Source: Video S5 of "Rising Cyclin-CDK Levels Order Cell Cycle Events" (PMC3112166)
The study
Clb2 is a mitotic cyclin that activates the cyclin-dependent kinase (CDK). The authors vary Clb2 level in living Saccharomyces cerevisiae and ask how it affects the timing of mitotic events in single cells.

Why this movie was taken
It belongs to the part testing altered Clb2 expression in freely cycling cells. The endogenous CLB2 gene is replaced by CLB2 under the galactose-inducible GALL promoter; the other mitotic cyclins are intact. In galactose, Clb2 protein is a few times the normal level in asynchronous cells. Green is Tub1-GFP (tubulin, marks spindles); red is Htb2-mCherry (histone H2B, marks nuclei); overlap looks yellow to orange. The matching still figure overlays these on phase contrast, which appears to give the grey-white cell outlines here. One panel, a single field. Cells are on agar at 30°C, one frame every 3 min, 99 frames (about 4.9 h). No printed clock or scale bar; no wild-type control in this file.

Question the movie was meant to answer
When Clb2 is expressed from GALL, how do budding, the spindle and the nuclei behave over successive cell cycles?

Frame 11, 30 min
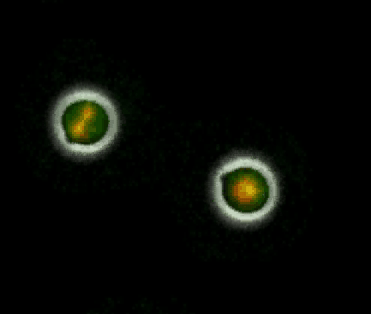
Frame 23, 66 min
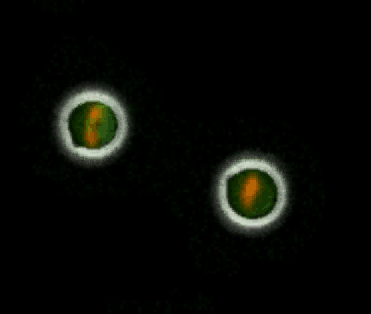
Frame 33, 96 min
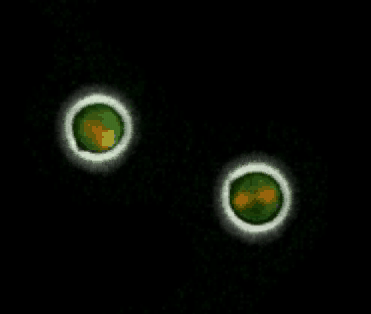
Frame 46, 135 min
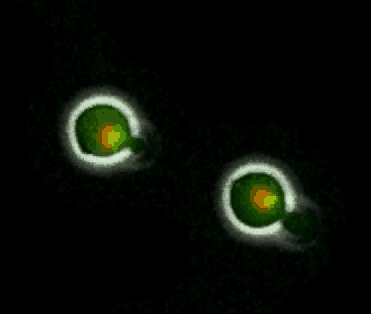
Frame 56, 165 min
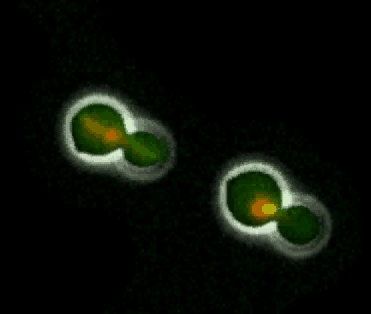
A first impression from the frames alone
Segregated chromosome masses come back together in one cell body. Seen: two separate Htb2-mCherry masses approach and merge by 108-114 min. In the farther cell they approach at 96-99 min, separate again at 102-108 min and then join, so the motion is not a simple recoil. In the nearer cell a histone-containing link appears between the masses at 93-99 min. Known: the yeast nuclear envelope stays closed in mitosis. Inference: without cytokinesis, a still-connected dumbbell nucleus may collapse once the spindle goes, or two nuclei may be gathered by microtubules and overlap or even fuse. This would be a route to endoreduplication or binucleate cells.

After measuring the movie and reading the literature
Divided yeast nuclei rejoin inside one cell
In two of two yeast cells that divided their nucleus without making a bud, the two chromosome masses came back together about half an hour later, just as a new bud appeared; the source paper already reports that such nuclei "often coalesced".

First, what cannot be tested: no nuclear envelope, spindle-pole or perturbation data exist in this movie, so it cannot say whether nuclei fuse, stayed joined, or only touch, nor what moves them.

What is seen is sound. In 2 of 2 unbudded cells, two separated histone masses at 84-90 min later become one. In the lower-right cell they stay 18-25 px apart with signal between them at 93-105 min and form one mass from 108 min. In the upper-left cell they run together at 93-99 min, part again (26 px, valley 0.11 at 108 min) and join from 114 min. So the approach is reversible in 1 of 2 cells. The signal between lobes appears in both cells, not just one, and may be blur in a colour-quantised single view.

A further measurement asked whether joining matches the start of the next cycle (seen). In 2 of 2 cells the outline opens at the bud site within about 6 min of final joining, and peak tubulin signal rises. I infer that microtubules of the new cycle gather poles and nuclei, about 55% likely. Two results speak against a simple version: the left cell's first, temporary merge came without a bud opening or tubulin rise, and weak double peaks return in both cells at 138-159 min, perhaps through colour mixing. Collapse of a still-connected nucleus and overlap in projection remain open.

The later history differs between the two cells. The left one emerges from its next mitosis with two masses in the mother and one in the bud, and the mother later has two tubulin foci: two nuclei, or one with extra poles. The right one divides one mass along one visible spindle. One cell each way supports no rule. Endoreduplication is untested, because red totals are unfit for ploidy.

Other movies do not help: the three opened show tubulin only, in another strain.

The finding is already in the source paper. It says that after these premature divisions "SPBs and nuclei often coalesced" and cells rebudded, often giving multinucleate progeny, and cites this video. Fig. 6C shows two masses at 87 min and one at 126 min in these cells; Fig. 7 does not show the event. The nearest outside paper opened, on Candida albicans, used an envelope marker to separate re-fusion from failed separation (PMC3958355). What remains unstated is frame-by-frame timing in two cells.

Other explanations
1. A still-joined dumbbell nucleus closes up after spindle loss, about 25%. For: signal between lobes in 2 of 2 cells; complete failure to separate is documented in Candida (PMC3958355). Against: slow, and the left cell reopens to 26 px, v 0.11; a thin bridge is not excluded.
2. Two separate nuclei that overlap only in projection through rotation or drift, about 17% as a full account. For: single view; the left cell's 96-99 min merge comes apart; weak double peaks return at 138-159 min. Against: final joining matches budding in 2 of 2 cells.
3. Display or colour-quantisation artefact, about 3%. Against: valleys go from 0.02-0.11 to a single peak.

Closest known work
PMC3112166 (source, opened): the same cells and event, in words and Fig. 6C; leaves only frame-by-frame timing unstated.
PMC3958355 (opened in passages), nearest outside paper: Candida albicans in fluconazole; sister nuclei "collapse" into an apparently tetraploid nucleus; by Nup49-GFP 42% re-fuse after full separation and 58% never separate (n=12); multiple spindles persist. Same: rejoining after anaphase without cytokinesis. Differs: species, cause, three-compartment cells.
PMC7876276 (opened in passages): S. cerevisiae lacking Alk1 become binucleate when budding is blocked. Same: nuclear division without a bud. Differs: rejoining not mentioned in the passages read.
PMC2958848 (abstract only): tubulin mutants lacking Dyn1 or Kar9 show raised ploidy.
Left as new: only the reversible approach (1 of 2 cells) and the match to bud opening (2 of 2).

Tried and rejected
Summed redness as a ploidy measure: right cell about 430 after merging, 580-750 after the next mitosis, bud:mother about 380:225; left cell about 430 rising to about 950. Colour levels, focus and slow accumulation make it unusable. Looked for two parallel spindles in the right cell at 153-186 min: only one visible, but close pairs would not resolve. My earlier statement that both cells keep one stable mass for 45 min is withdrawn: weak double peaks recur. Looked for the event in S2-S4: no nuclear marker.

